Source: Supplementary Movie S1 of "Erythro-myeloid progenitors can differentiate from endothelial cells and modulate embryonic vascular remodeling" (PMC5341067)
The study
The authors use lineage labelling, whole-embryo culture and live imaging to ask where EMPs, early blood progenitors of the yolk sac, come from, and how they relate to the endothelium, blood flow and vessel remodeling.

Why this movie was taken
To follow individual labelled cells live in a cultured embryo with ongoing blood flow. Csf1r-MeriCreMer; Rosa26-tdTomato embryos were pulsed with tamoxifen at E7.75, harvested at E8.5, injected into the vessels with Alexa Fluor 488 acetylated LDL (AcLDL), cultured overnight (about 16 h) with 4-hydroxytamoxifen, then filmed. Red: tdTomato, marking Csf1r-expressing cells and their descendants. Green: AcLDL, injected to label endothelial cells. Single panel, confocal, one image every 6 min for about 10 h; no clock visible in the frames supplied. White and yellow arrowheads mark tdTomato-positive cells the authors followed. The scale bar is unlabelled; the matching figure gives 50 µm.

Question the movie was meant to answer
How do Csf1r-lineage cells behave over time in relation to the vessel wall and the circulation, in shape, position and fate?

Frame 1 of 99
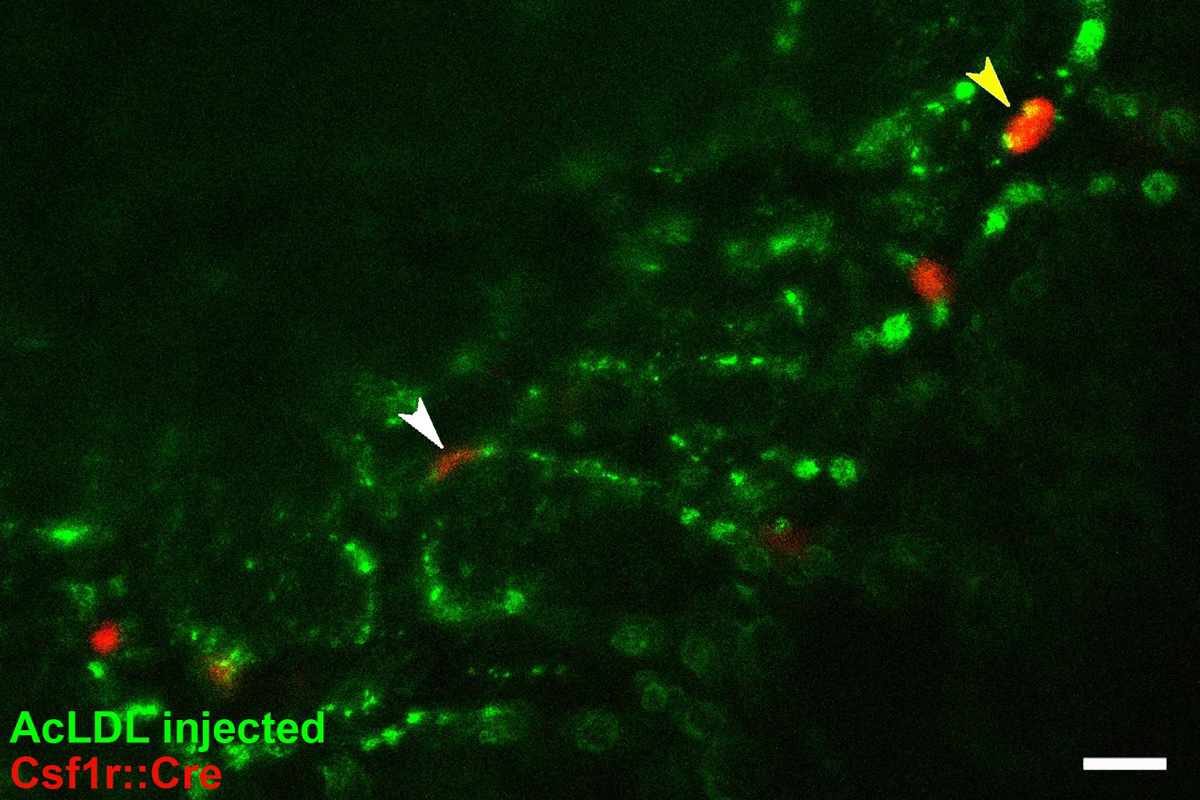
This is the yolk sac of a cultured mouse embryo, where thin endothelium encloses plasma and circulating blood cells while the early plexus remodels. In other work, some yolk sac endothelial cells are hemogenic: they lose their flat shape, round up and release EMPs, which seed definitive red cells, megakaryocytes and myeloid cells, including macrophages. Csf1r-driven recombination at E7.75, prolonged by 4-hydroxytamoxifen in culture, permanently marks expressing cells and their progeny with tdTomato. AcLDL injected into the vessels is taken up by scavenger receptors, so it marks cells exposed to plasma, mainly endothelium. Macrophages also take it up, so double label alone does not prove endothelial origin.

About 16 h after harvest, endothelial cells hold AcLDL in strings of puncta, probably endosomes and lysosomes, that trace curved vessel walls. Round, faintly rimmed cells between them are probably primitive erythroblasts. The tdTomato cells are sparse and already differ in shape. The white-arrowed cell is thin and elongated, in line with an AcLDL-positive wall, as an endothelial cell would be. The yellow-arrowed cell is a thick oval with AcLDL patches at its edge, either internalized or belonging to a neighbour. Others are compact. Whether these shapes are stages of one process or separate cell types needs tracking over time.

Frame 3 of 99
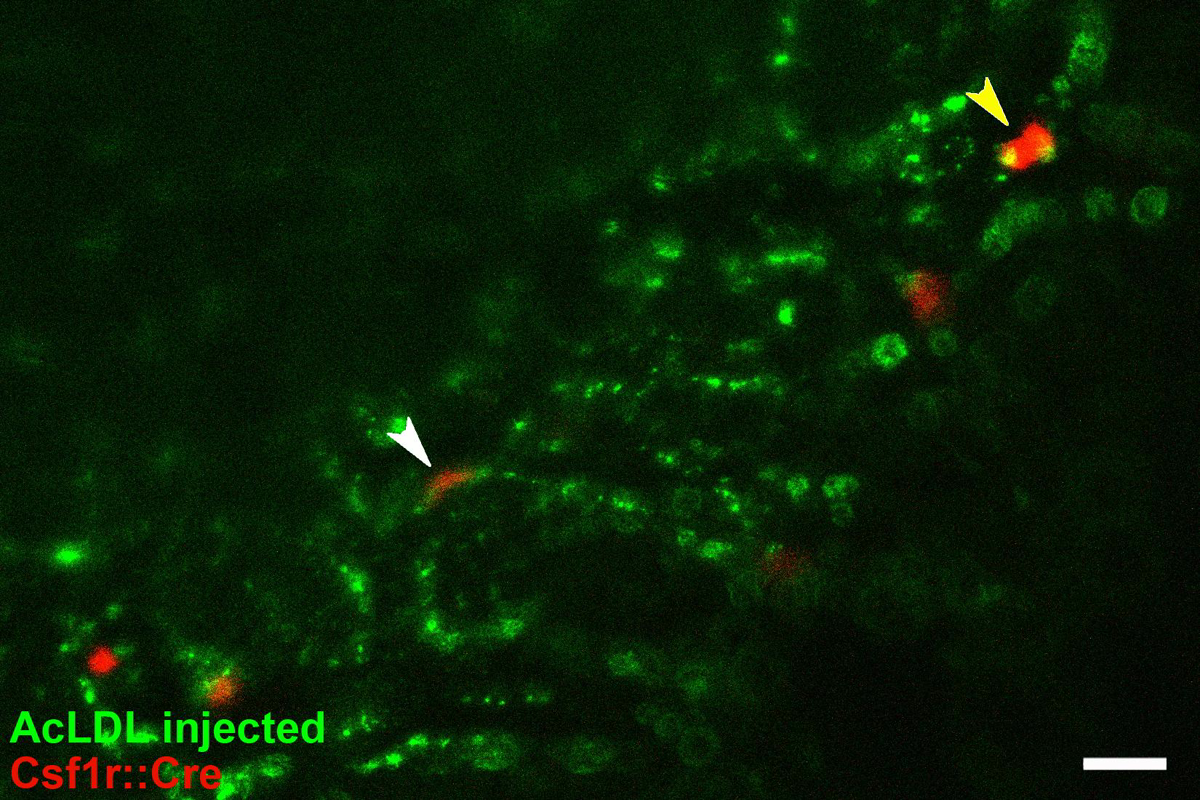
The yellow-arrowed cell is reshaping its body within 12 minutes while holding its place among its neighbours. Its smooth oval becomes indented and two-lobed, probably through actomyosin contraction and local protrusion. Its AcLDL patches stay with it and now lie toward opposite ends, which favours cargo inside the cell over a neighbour's signal, though closely attached material is still possible. Such shape change fits a motile progenitor or macrophage, or an endothelial cell starting to round up. An early division is possible too, but no separation is visible.

The white-arrowed cell stays thin and aligned with the wall, so it shows no sign of rounding yet. The unarrowed compact cell between them looks dimmer and blurrier, probably from a focus shift.

Several round, AcLDL-rimmed cells also keep their positions. If these are erythroblasts, as I suggested, they are stalled or adherent rather than freely circulating; their identity remains open.

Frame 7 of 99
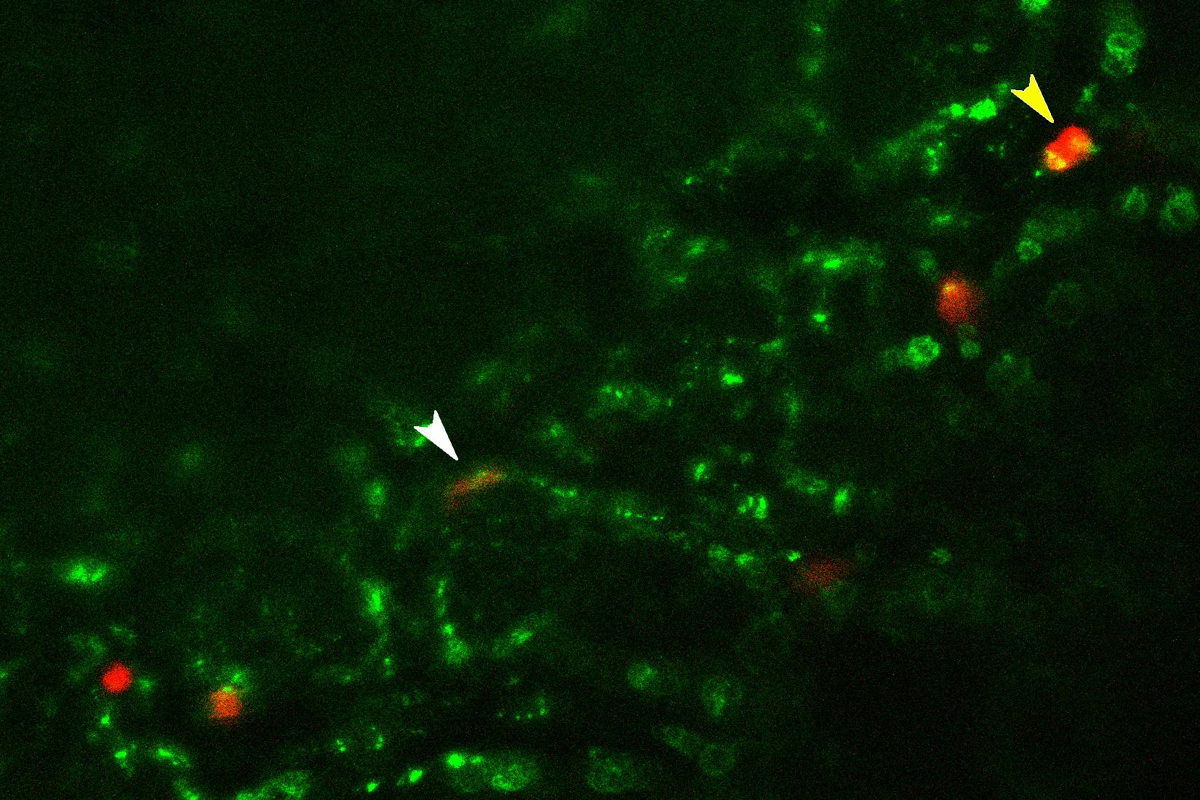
The labelled cells stay anchored over these 24 minutes, even though blood should be flowing through this plexus. They shift together with the vessel walls, so the displacement is tissue drift rather than migration.

The yellow-arrowed cell has closed its cleft and returned to a compact oval without producing a second cell, which weakens my suggestion of early division. Its AcLDL patches persist at opposite ends through the reshaping, strengthening the case for cargo in its own endosomes and lysosomes. Reversible cortical contraction probably drives the shape change, but a macrophage, a progenitor or a rounding endothelial cell could all do this.

The white-arrowed cell remains thin and in line with the wall, and AcLDL now overlaps much of its length. That fits an endothelial cell, although a small focus shift could superimpose a neighbour's signal.

The unarrowed compact cell keeps an AcLDL spot at one edge, and the ring-like cell beside it also stays put, so it too is adherent or trapped.

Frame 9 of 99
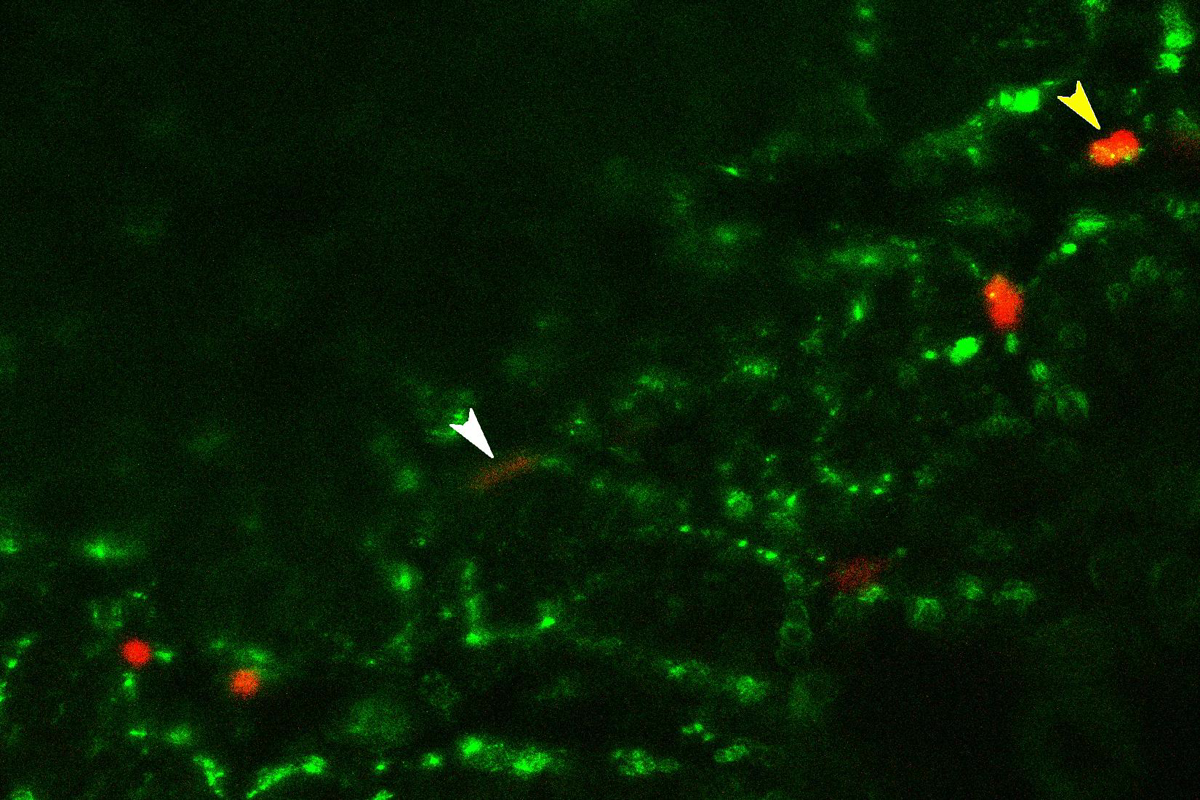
The yellow-arrowed cell is remodeling its cortex again without leaving its site: within 12 minutes its oval indents and becomes lobed, still as one body. Repeated indentation and relaxation fits cycles of actomyosin contraction better than cytokinesis. Its AcLDL no longer sits mainly at opposite ends but appears as small puncta along one side, as expected if endosomes move inside a deforming cell, though a new optical section could add to this.

The unarrowed compact cell now looks sharper and elongated where thin AcLDL-positive strands converge, probably at a vessel branch or a post between vessels. Its apparent brightening is probably a focus change, since nearby round cells also change in sharpness. It keeps its small AcLDL spot.

The white-arrowed cell stays thin and wall-aligned but shows little AcLDL overlap here, so my earlier use of that overlap as endothelial evidence was too strong. All the labelled cells still move with the surrounding tissue, and none has visibly entered circulation.

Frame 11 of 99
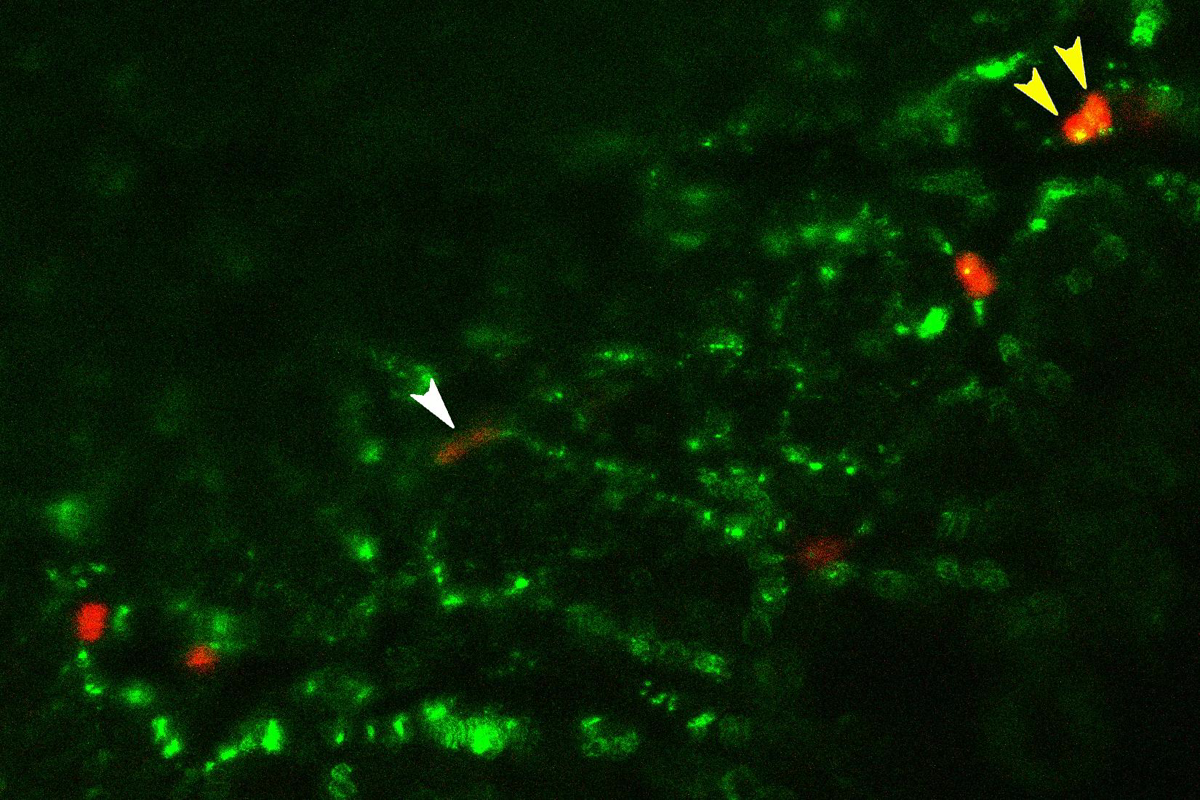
The yellow-arrowed cell is probably completing division, becoming two daughters that stay pressed together. Its indentation persists and deepens into a notch between two rounded lobes over 12 minutes, and the authors now mark each lobe separately. That sequence, from compact oval to cleft to paired lobes, fits mitotic rounding followed by furrow constriction, so I was wrong to favour simple contraction cycles in the last note. Two cells already in contact and now sliding apart remain possible, because no nuclei or membranes are labelled. AcLDL is strongest in one lobe, with only small puncta near the other, as could happen if endosomes and lysosomes are shared unevenly at division.

If this is division, the labelled cell is expanding locally without entering the circulation. The white-arrowed cell stays thin, in line with a string of AcLDL puncta. The unarrowed compact cell keeps its AcLDL spot within its outline, which favours internal cargo.

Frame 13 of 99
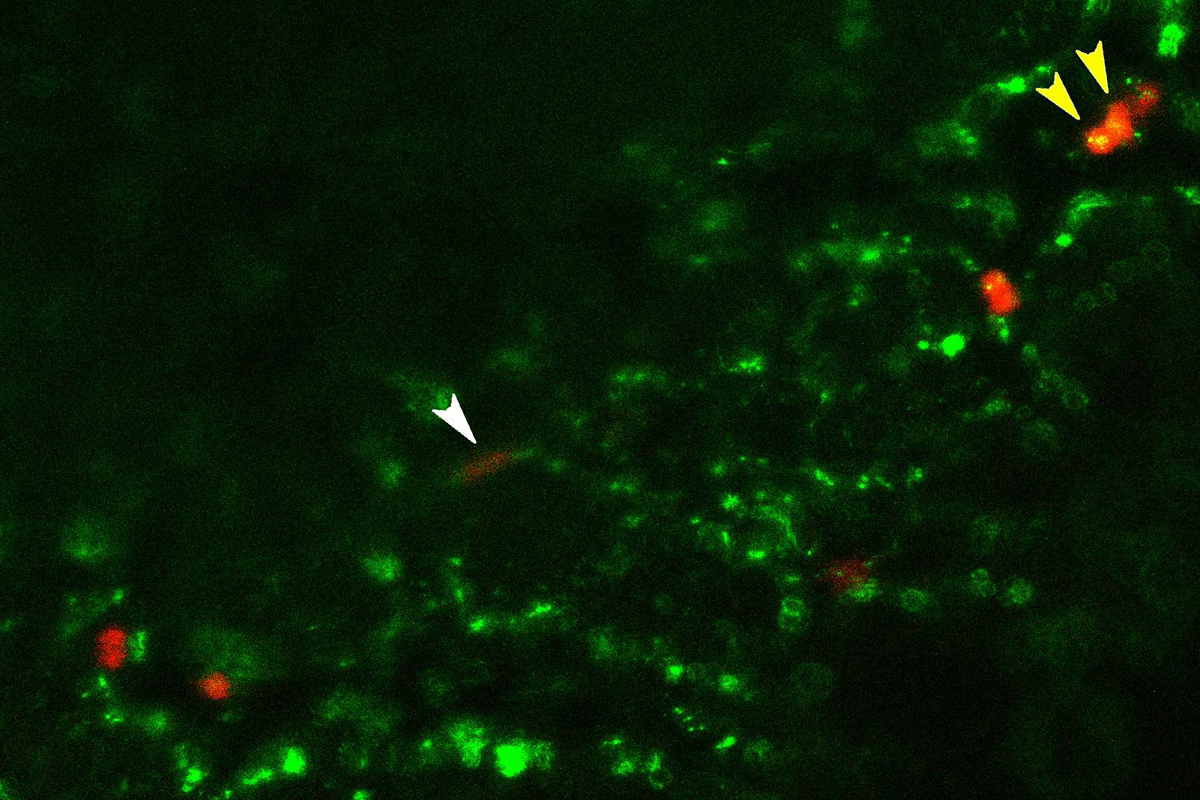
The two yellow-arrowed lobes, the probable daughters, stay attached without separating further, while another labelled cell approaches them. This third tdTomato cell, already dimly present beyond the pair, comes into focus and moves roughly 15–20 µm toward and partly over the far lobe in 12 minutes. That displacement relative to the pair and the surrounding AcLDL suggests crawling at a slightly different depth, so the pair was joined by an arriving cell and the three need not be clonal. Where it overlaps, it probably accounts for the far lobe's apparent lengthening.

A waist between the two marked lobes persists. That fits the end of cytokinesis, when sisters often remain joined by a midbody or by adhesion, though two neighbouring cells remain possible. AcLDL puncta now appear in both lobes but are denser in the near one, so my idea of uneven sharing holds only loosely and depends on the optical section.

Several ring-like cells near the unarrowed compact cell change their arrangement while that cell keeps its site between AcLDL-positive strands. I was too general in calling such round cells stalled or trapped: some probably move in the lumen. The white-arrowed cell remains thin and wall-aligned.

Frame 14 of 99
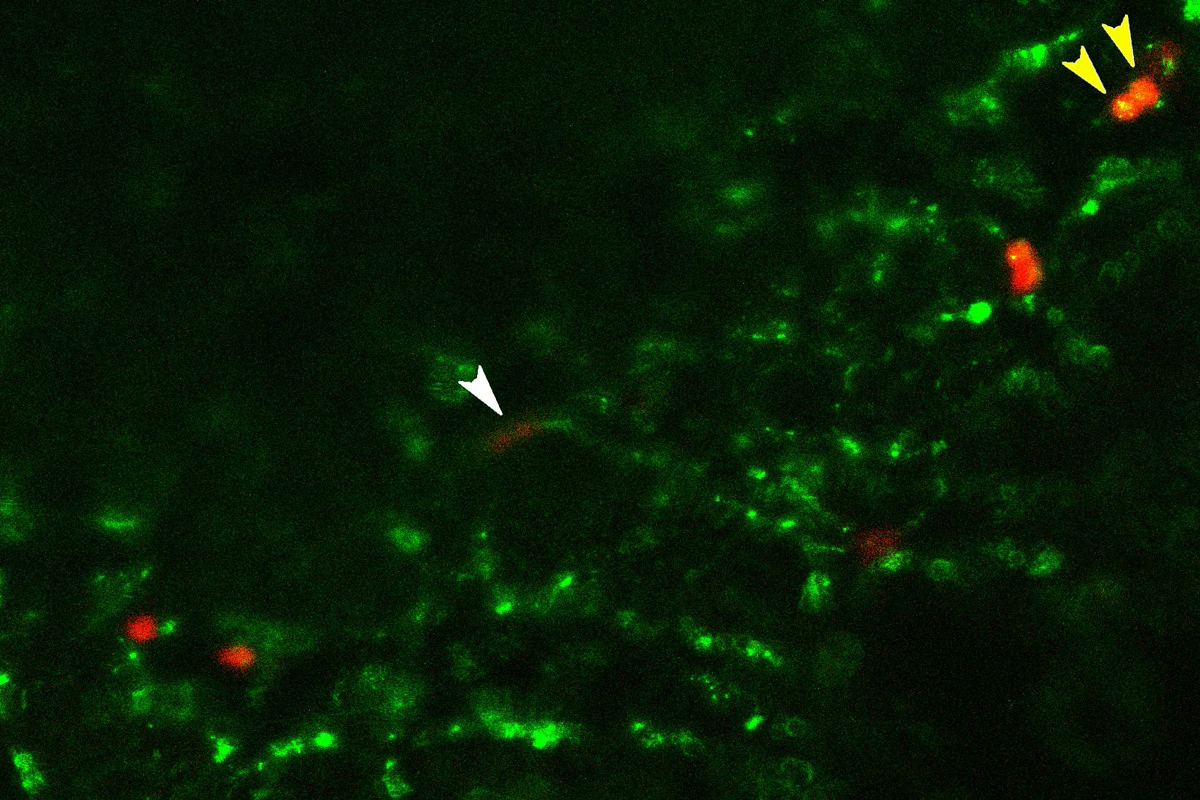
The yellow-arrowed pair stays joined, and both lobes look round again because the third tdTomato cell no longer merges with the far one. The third cell is dimmer, separated by a gap, and has slipped a little farther around the pair, which fits a cell crawling past at another depth. My suggestion of a clonal cluster therefore looks weak. Two similar round bodies with a waist fit sister cells late in cytokinesis, with cortical tension rounding each one, though without a nuclear label this remains probable. AcLDL puncta persist in both, strongest in the near cell.

The unarrowed compact cell lengthens and curves slightly, keeping its AcLDL spot at one end and its place between the strands. It is probably crawling in place or adjusting its adhesions, although one 6-minute step cannot separate this from a change of optical section.

The white-arrowed cell remains thin, end to end with an AcLDL-positive strand, as an endothelial cell would be. It shifts with the vessel walls, so this is tissue drift, not release into flow.

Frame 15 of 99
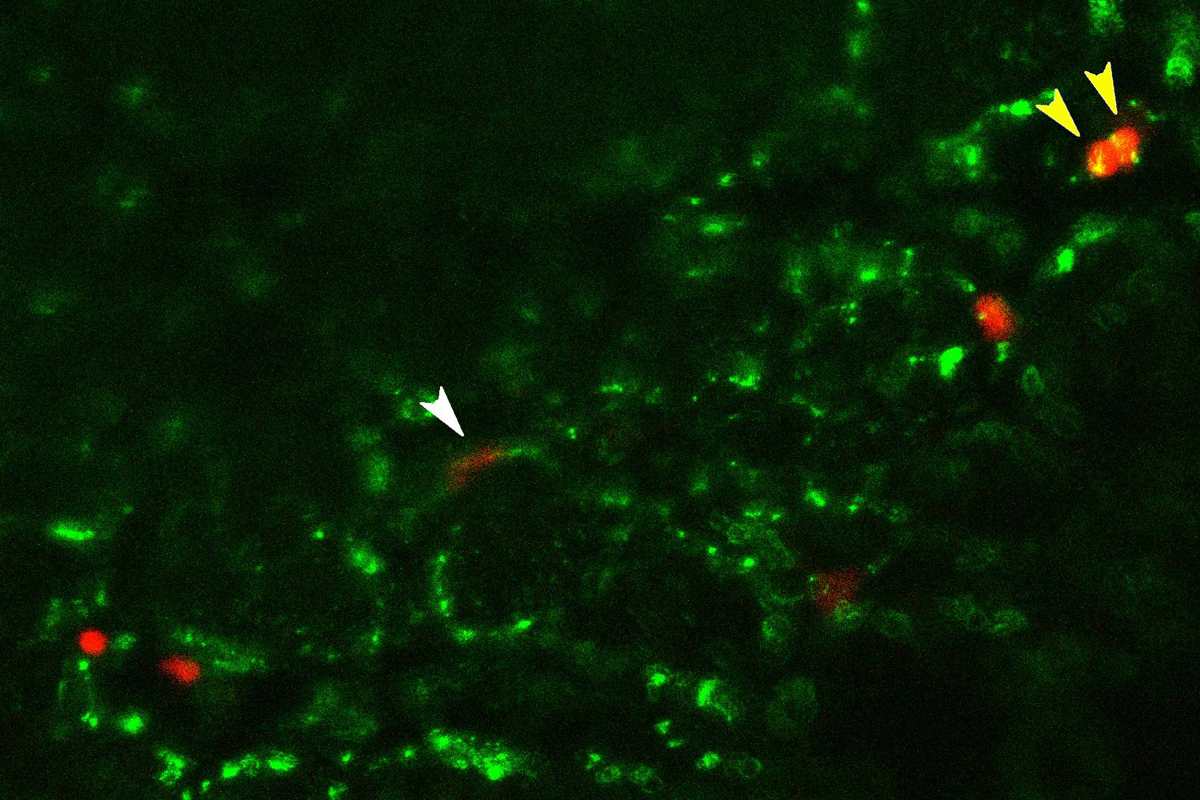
The yellow-arrowed pair stays joined as two rounded cells, with a clear waist and AcLDL puncta in both, densest in the near one. Six minutes without separation or re-fusion into one oval still fits sisters held together by a midbody or adhesion, though two neighbours in contact remain possible.

The unarrowed compact cell has shortened from its curved, elongated outline to a plain oval, keeping an AcLDL spot at its edge and its place between AcLDL-positive structures. My suggestion that it was crawling looks weaker: a brief cortical change or a new optical section, which also dims it, would explain this better.

The yolk sac wall pivots and slides slightly, carrying labelled cells and AcLDL-positive endothelium together. The white-arrowed cell moves with it, still thin and continuous with its AcLDL-positive strand, so it shows no rounding. None of the labelled cells visibly detaches into the flow.

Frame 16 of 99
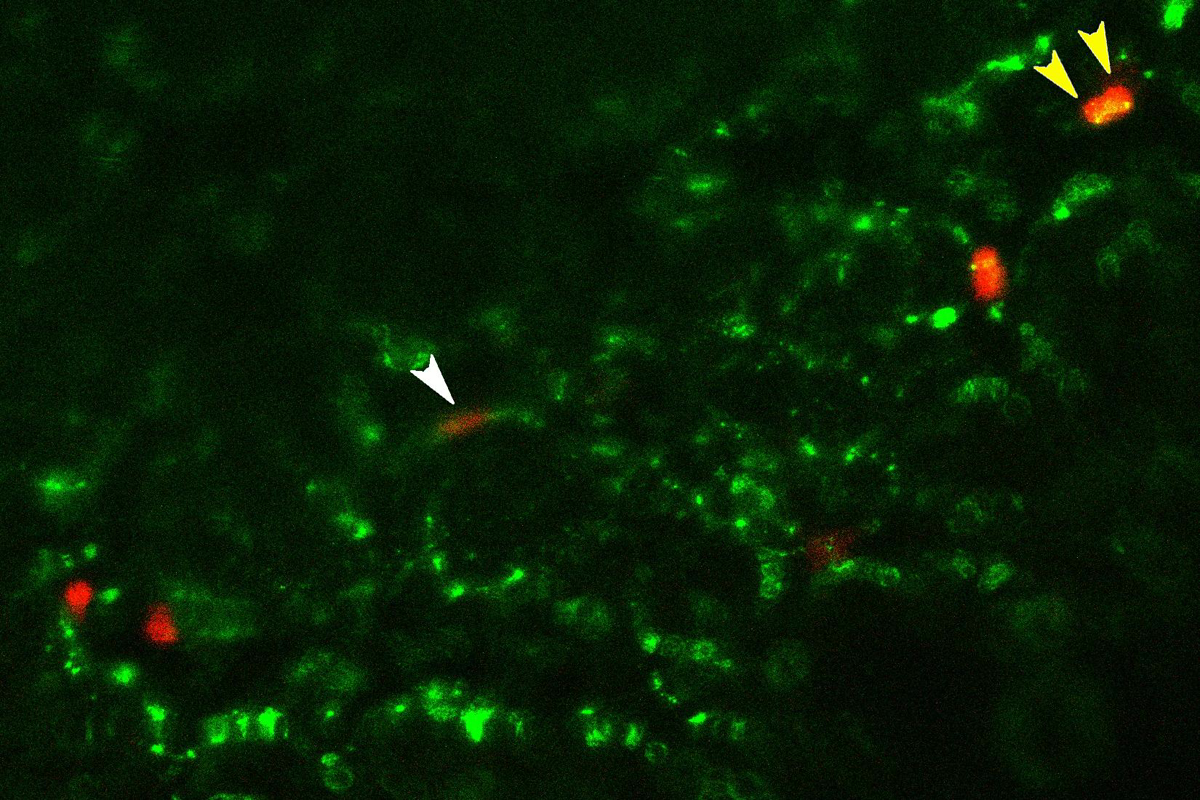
The yellow-arrowed cells have drawn closer or flattened against each other: their clear waist has almost gone and they now form one short bar, with AcLDL puncta toward both ends and between them. Sisters can press back together as cortical tension relaxes after division, so this does not rule out cytokinesis, but it weakens the notch as evidence. A single cell that indents and relaxes, or an optical section missing the cleft, would look the same.

The unarrowed compact cell has lengthened again at the same site, still holding its AcLDL spot at one edge. This back-and-forth suggests adhesion with a flexible cortex rather than directed crawling, although tissue sliding during the scan could also distort its outline.

AcLDL-rimmed round cells nearby change arrangement more than the labelled cells do, which fits some of them moving in the lumen. The white-arrowed cell stays thin and joined to its AcLDL-positive strand, drifting with the wall.

